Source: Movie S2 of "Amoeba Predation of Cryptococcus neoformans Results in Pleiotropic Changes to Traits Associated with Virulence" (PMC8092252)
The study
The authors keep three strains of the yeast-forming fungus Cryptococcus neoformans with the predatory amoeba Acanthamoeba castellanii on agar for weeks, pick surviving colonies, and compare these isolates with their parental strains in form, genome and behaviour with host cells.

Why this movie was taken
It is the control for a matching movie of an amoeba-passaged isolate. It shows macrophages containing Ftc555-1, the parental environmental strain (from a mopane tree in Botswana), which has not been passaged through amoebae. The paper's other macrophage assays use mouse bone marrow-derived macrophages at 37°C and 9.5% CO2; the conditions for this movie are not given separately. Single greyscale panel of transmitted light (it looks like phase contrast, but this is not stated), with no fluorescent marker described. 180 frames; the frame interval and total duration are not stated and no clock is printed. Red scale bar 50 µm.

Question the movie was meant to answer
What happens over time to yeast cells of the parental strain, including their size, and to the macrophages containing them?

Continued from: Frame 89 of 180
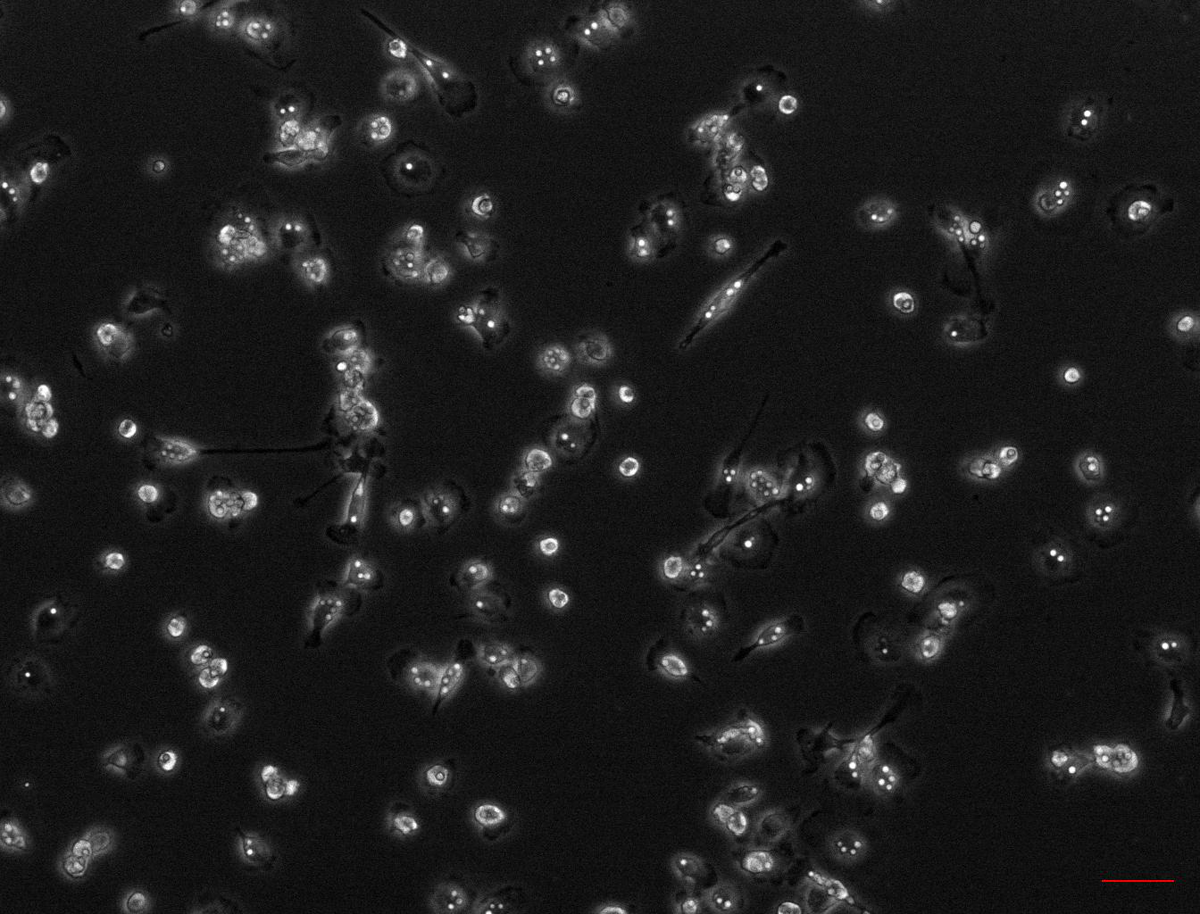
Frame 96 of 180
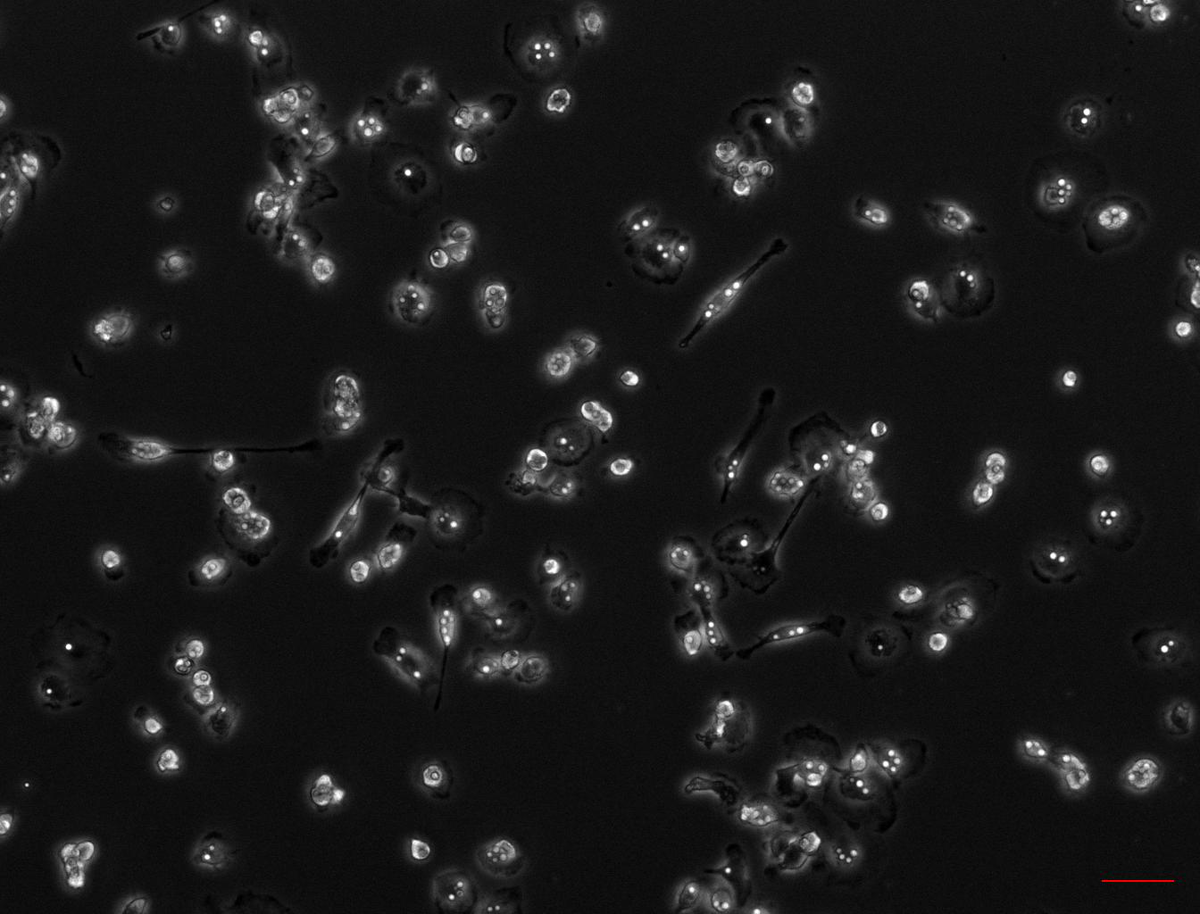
The macrophages keep breaking and remaking contacts, and the horizontal host now shows where its resistance lies. The column of infected cells pulls away from its tail, and the upper part contracts into a compact, lobed group. Yet the tail tip slips only about 10 µm and then holds on a small expanded foot. The tip was therefore probably anchored to the substrate rather than held by the column. The yeast-filled body keeps creeping, nearly 20 µm in this interval, behind a new, broad front, so the front still gains ground and the tail simply lengthens.

That compact group matters for counting yeast: it forms from several infected hosts that drew together, so its crowded contents are pooled. Retraction remains fast elsewhere: the long-tailed host near the top collapses into a compact cell within about one frame. In the central cluster, one spindle pulls free while another macrophage draws out a long tail from its neighbours. Below it, a small spindle lengthens and spreads its yeast into a file.

The lone spindle barely moves, and flat hosts keep groups of about two to four yeast near 4 µm. I see no definite budding, enlargement, expulsion or lysis, so the parental yeast still look restrained or slow-growing.

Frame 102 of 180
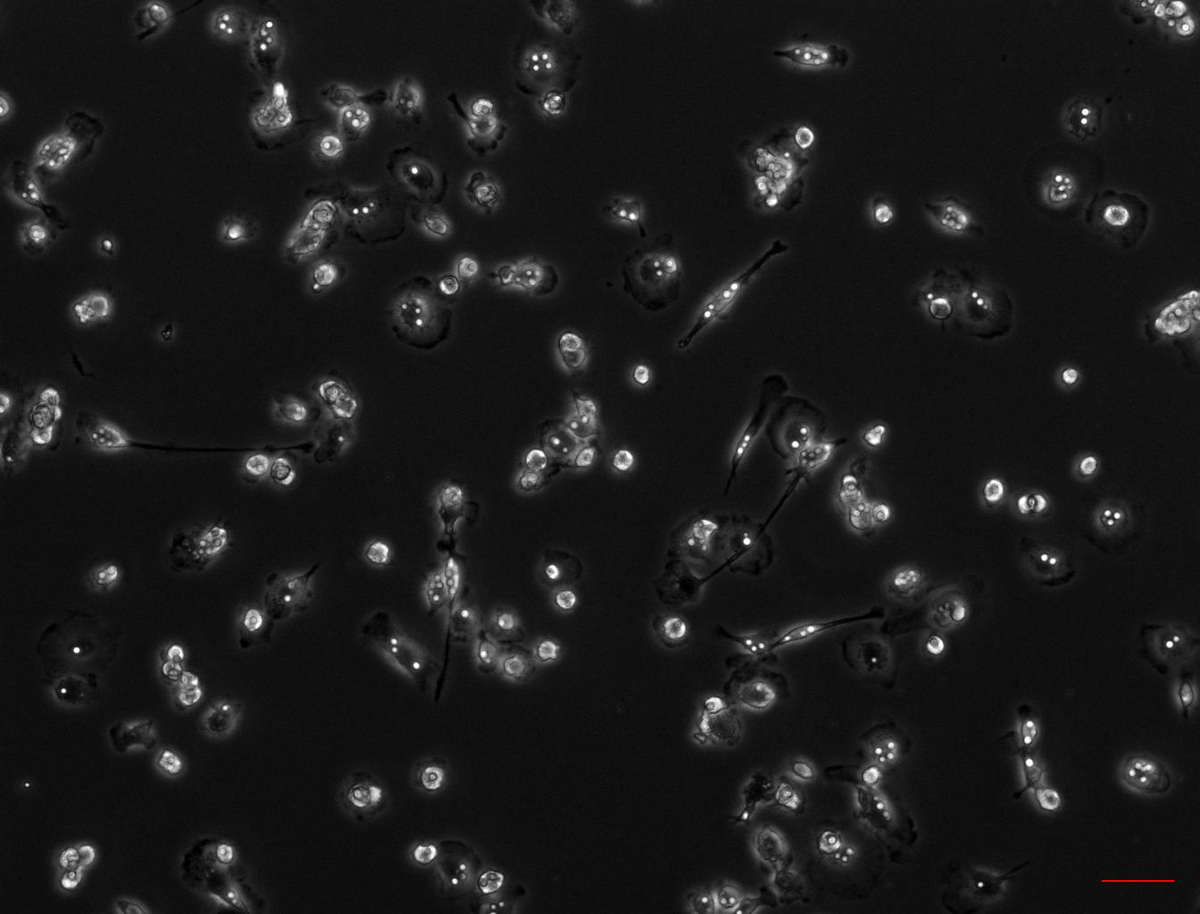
Macrophages carrying the parental yeast keep switching quickly between adhesion states. A bright, round cell drifts away from an upper cluster, then within one frame stretches into a spindle with its yeast in file. This is the clearest sign yet that a rounded host can be alive and can repolarise. The cluster it left meanwhile contracts into a crowded, lobed group.

The yeast-filled body of the horizontal host advances by about its own length, shortening its front, while the tail tip stays put. The column has moved off and the tip still holds, so substrate anchoring looks more likely. A small cell released from the neighbouring spindle group crawls to the tip and spreads there. In the central cluster, the thick process becomes a longer, thinner tail across flattened neighbours, probably drawn out as its owner pulls away.

One round cell near the right looks two-lobed, but division cannot be told from contact. The lone spindle keeps its four yeast and flat hosts keep theirs at about 4 µm, with no definite budding, enlargement, expulsion or lysis.

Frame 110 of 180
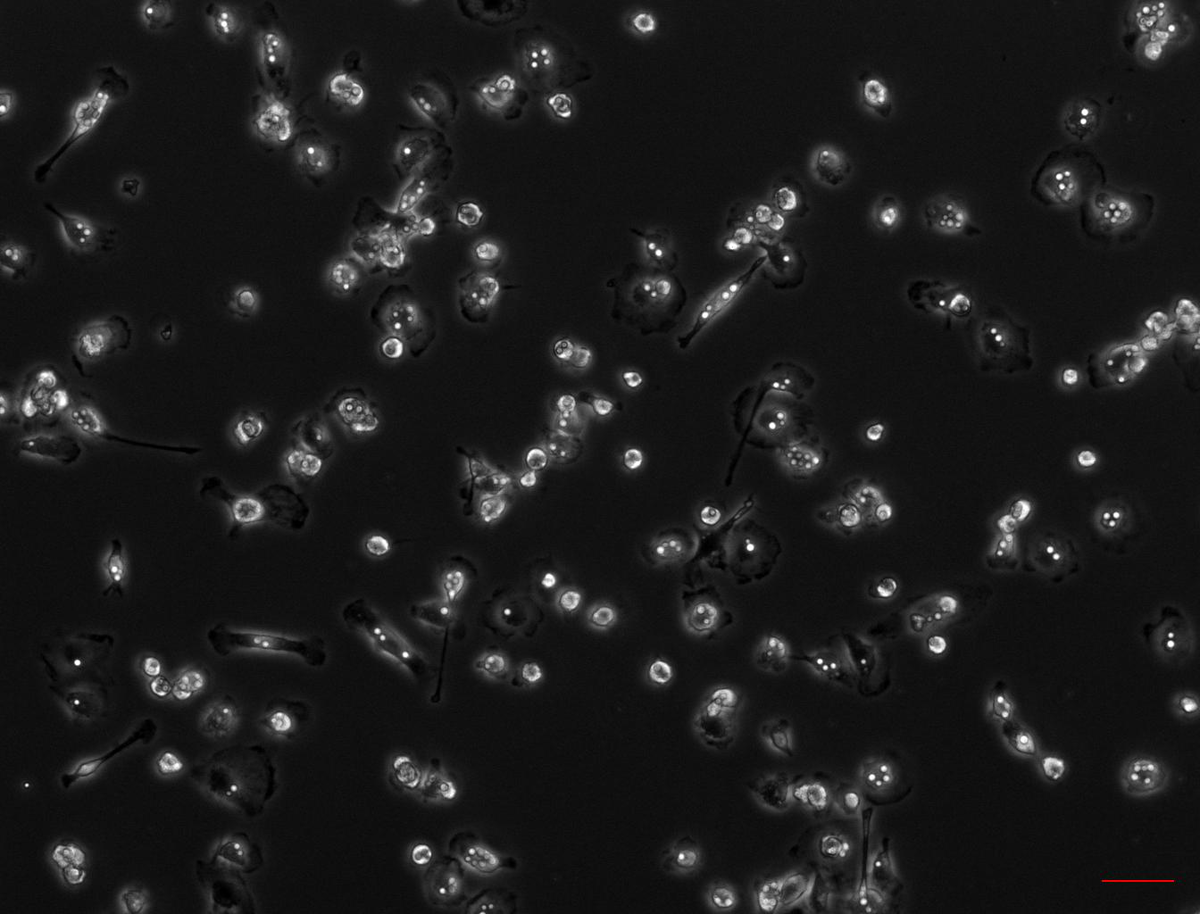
The rear of the horizontal host finally lets go. Its tail tip holds until frame 104, then slides toward the yeast-filled body over about four frames and stalls, taking the tail from about 125 to 65 µm by frame 110. This is slower than earlier recoils, so the tail is probably peeling off with drag rather than snapping free. The body creeps on no faster than before and reaches an infected cluster, which suggests that rear attachment was not what limited its speed.

Other releases are fast: a long spindle among the lower hosts shortens within about two frames, and the central cluster's thin tail loses its span within one. New spindles form at the lower left, so macrophages can still repolarise.

At the upper right, a bright round host flattens and reveals about five grouped yeast; rounding had probably hidden them, so this need not mean growth. The lone spindle keeps its file. Traceable yeast remain about 4 µm across, with no definite budding, enlargement, expulsion or lysis.

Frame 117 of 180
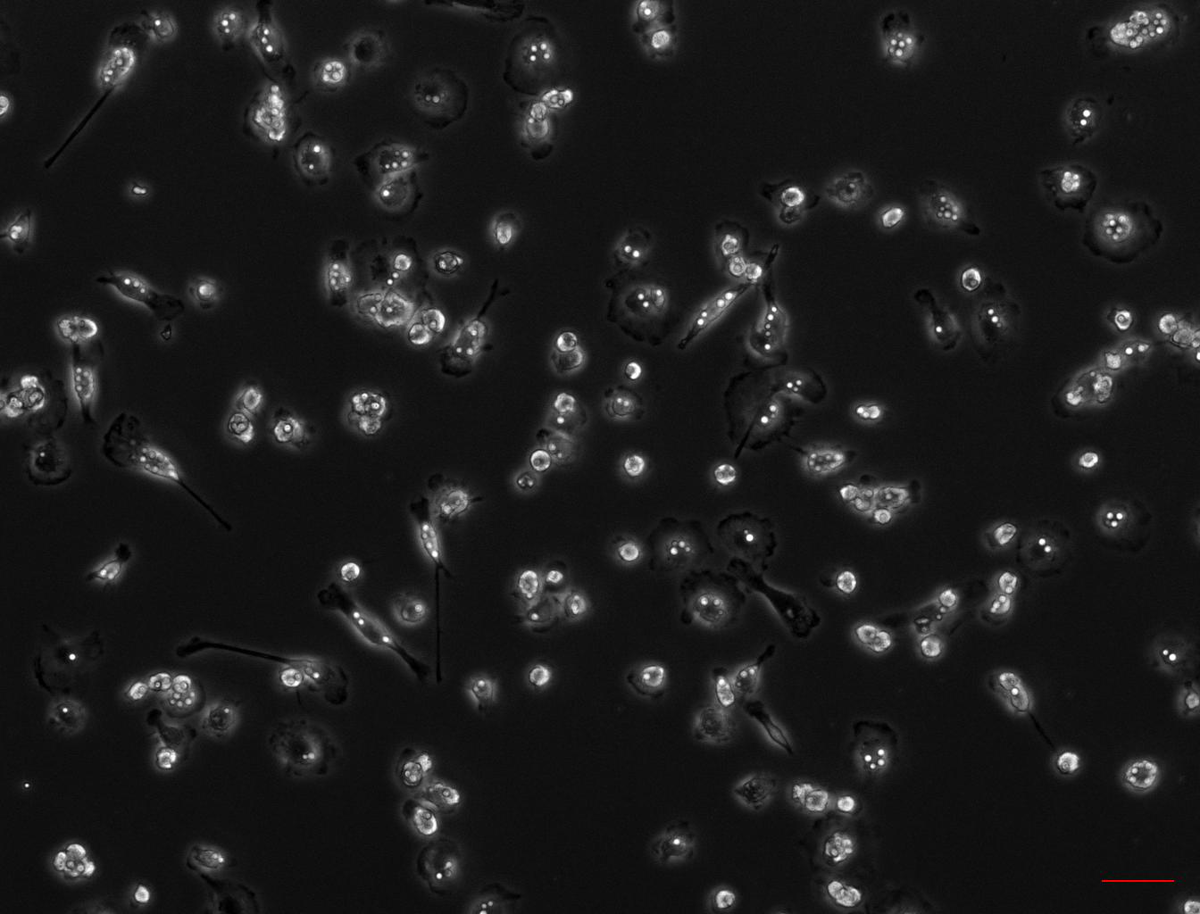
Some macrophages now break their symmetry and pick a single front, despite their yeast load. One begins with a bright, rounded body between two opposing lamellae. It loses one within about two frames, then broadens the survivor while the body advances behind it, the yeast fall into file and a tail lengthens at the former second front. Probably Rac-driven actin assembly wins at one end while Rho-myosin contraction takes over the other, though nothing here reports those molecules. A two-ended spindle nearby does the same, its yeast-bearing end spreading as the other end thins to a tail.

The horizontal host, by contrast, keeps its remaining tail until about frame 113, then loses it within about three frames and becomes a compact spindle turned to a new axis.

The lone spindle keeps its file of four yeast, each about 3–5 µm, while other macrophages begin to gather at one of its ends. A few hosts, notably at the upper right, look crowded with round bodies; yeast growth, swollen vacuoles and overlapping cells are all possible. I see no definite budding, enlargement, expulsion or lysis.

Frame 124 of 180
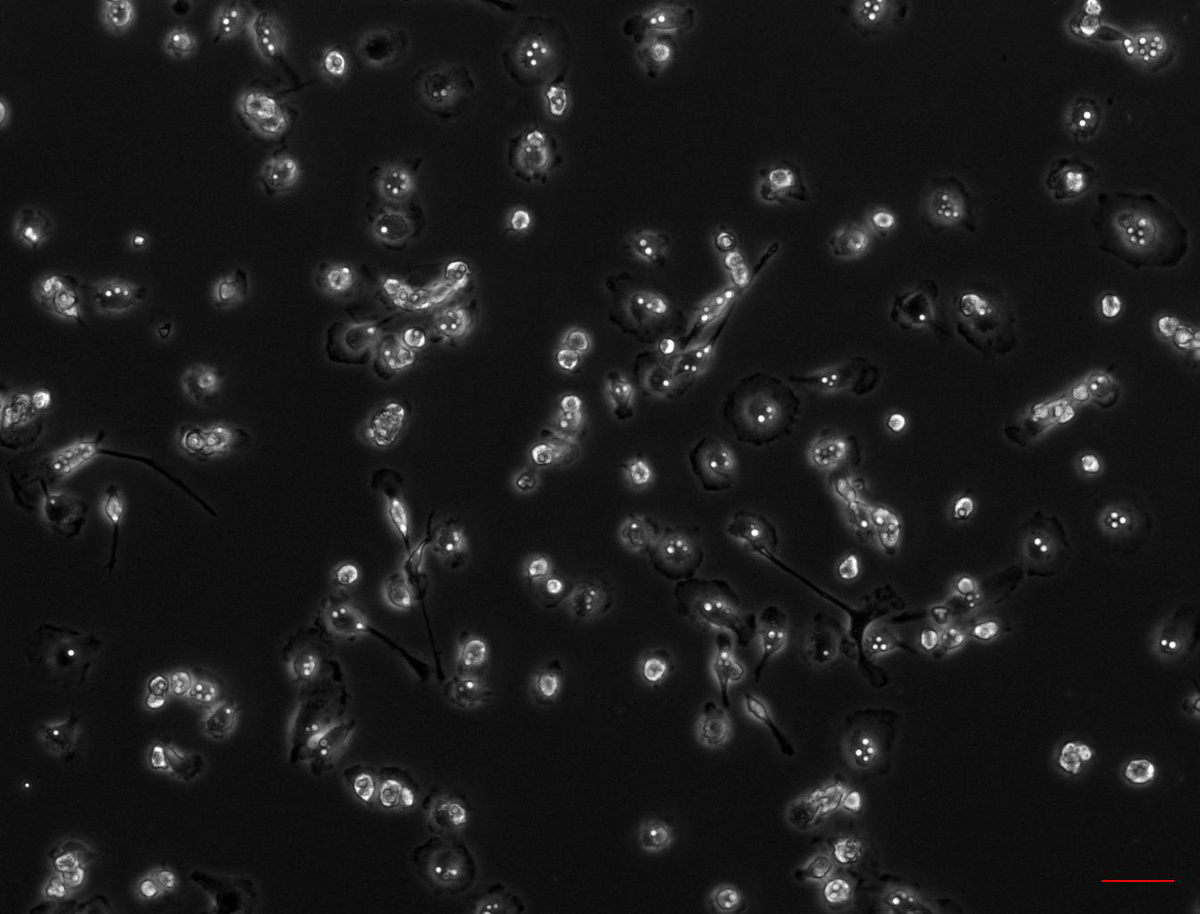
The macrophages' single-front polarity proves short-lived. The host that had just chosen a front narrows its broad lamella to a thin process by frame 121, as it nears infected neighbours, yet its body keeps moving. Its tail tip stays almost fixed, so the tail stretches from roughly 50 to 90 µm and bends as the body turns. Contact may be suppressing protrusion, though spontaneous collapse is possible. The two-ended spindle below loses its tail by frame 121, and its host spreads flat.

Tension can also bring cells together: on the right, a host joined to a round cell by a thin process shortens it between frames 119 and 121, and the two bodies then gather into a lobed group. In the central cluster, a thin process lengthens between a yeast-bearing body and a broad lamella.

The crowded upper-right host now resolves into a cell with about five or six round bodies and a separate neighbour, so overlap probably explains part of that crowding. The lone spindle keeps its four yeast even as round cells and a second four-yeast host press against it. Traceable yeast stay about 4 µm across, with no definite budding, expulsion or lysis.

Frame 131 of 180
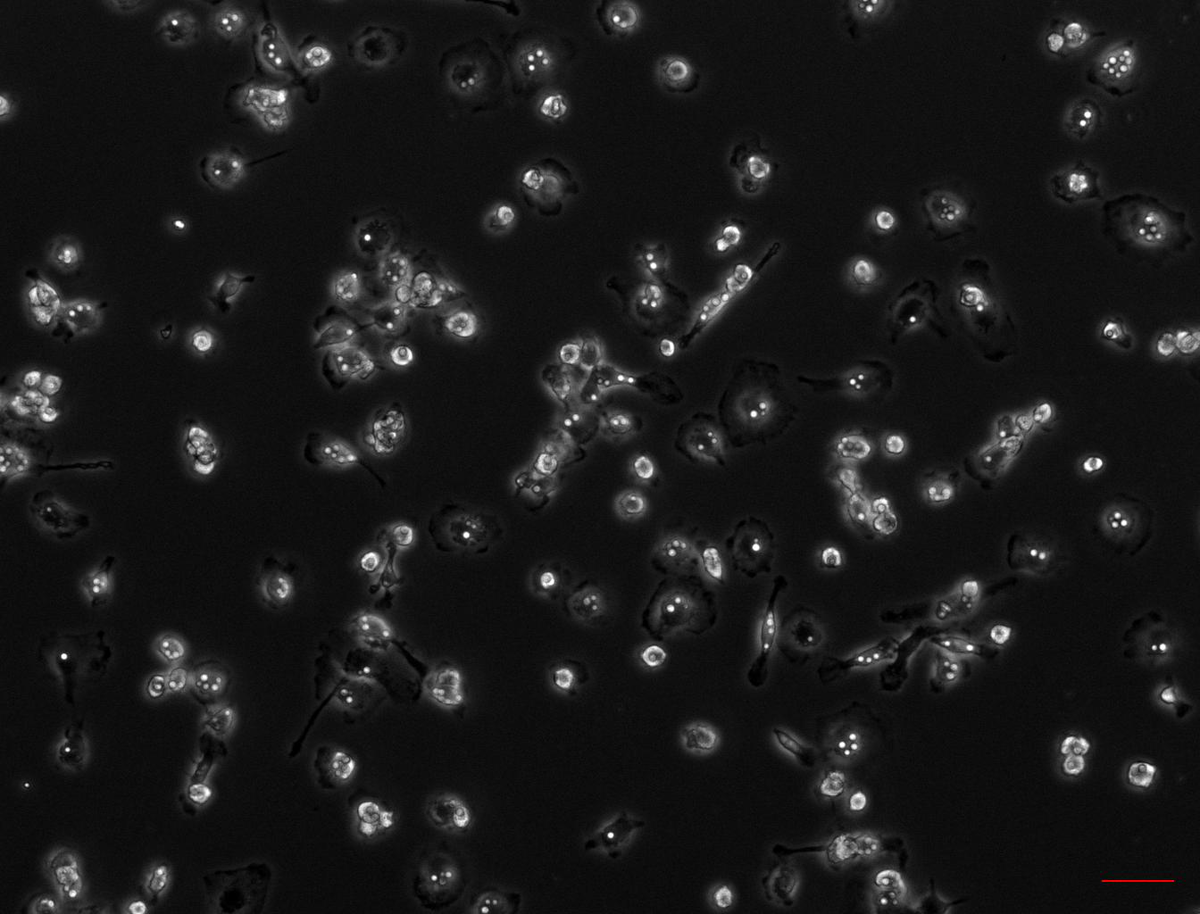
Contact with a neighbour now redirects a yeast-bearing macrophage without trapping it. In the lower left, a spindle-shaped host drags a very long tail until frame 126. By frame 127 it has lost most of that tail, and its body has jumped up to a stationary, crowded host. It then slides off the side and points a new front away, with a short new tail behind. This fits contact inhibition of locomotion, though one turn could be chance.

The polarised host at the left edge releases its bent tail, which swings straight as the body pulls away, so the tail was under tension. The tip then holds until frame 130, and the tail shortens by frame 131. The thin process in the central cluster retracts by frame 127, and its host spreads flat.

The crowded stationary body stays packed with round contents. It descends from several infected hosts that drew together earlier, so pooled yeast explain much of the packing, though vacuoles or some multiplication remain possible. Clearer yeast remain about 4 µm across, including about six in the upper-right host, with no definite budding, expulsion or lysis.

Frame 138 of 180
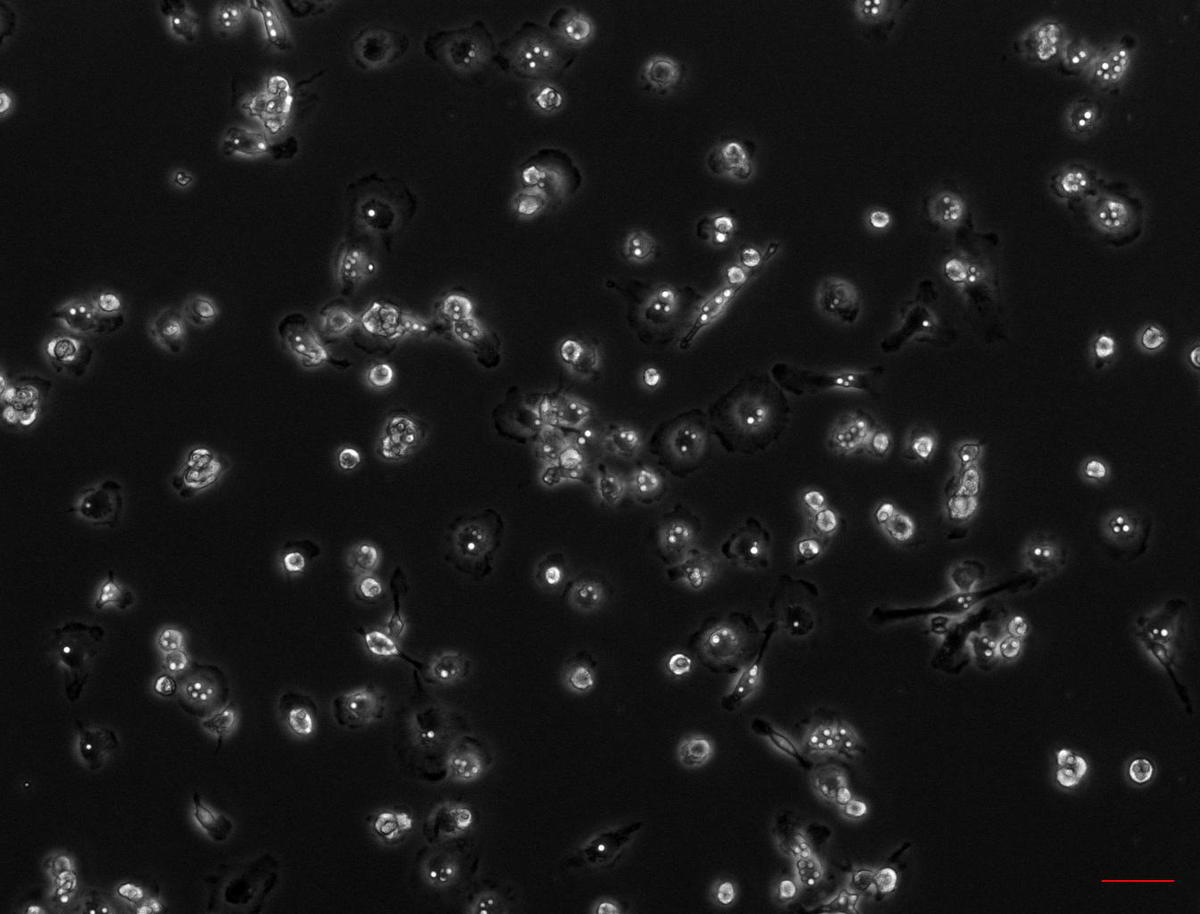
The infected macrophages can change direction by converting a rear into a front. Right of centre, a host with three yeast begins with a broad leading edge and a thin tail, but over about five frames the tail end widens into a lamella while the old front narrows. The yeast stay nearly in place, so polarity is reversing ahead of any clear travel. Probably Rac-driven actin assembly has restarted at the former rear.

Left of centre comes the nearest thing yet to an expulsion. One small bright body from a host holding about six moves to the cell's margin at frame 134 and lies at or just beyond it, sharply outlined, from frame 135 to 138. It stays within a few micrometres of the host, so a thin, unseen lamella may still enclose it.

A yeast-bearing spindle leaves the lower-right cluster by frame 135, trailing a long process, and crawls onto a flat host that held four yeast. By frame 138 about six or more round bodies lie there together, and overlap explains this sudden rise better than budding. In the central cluster, another host stretches its yeast into a file by frame 133, then loses its long projection around frame 137.

Traceable yeast remain about 4 µm across, with no definite budding, enlargement or lysis.

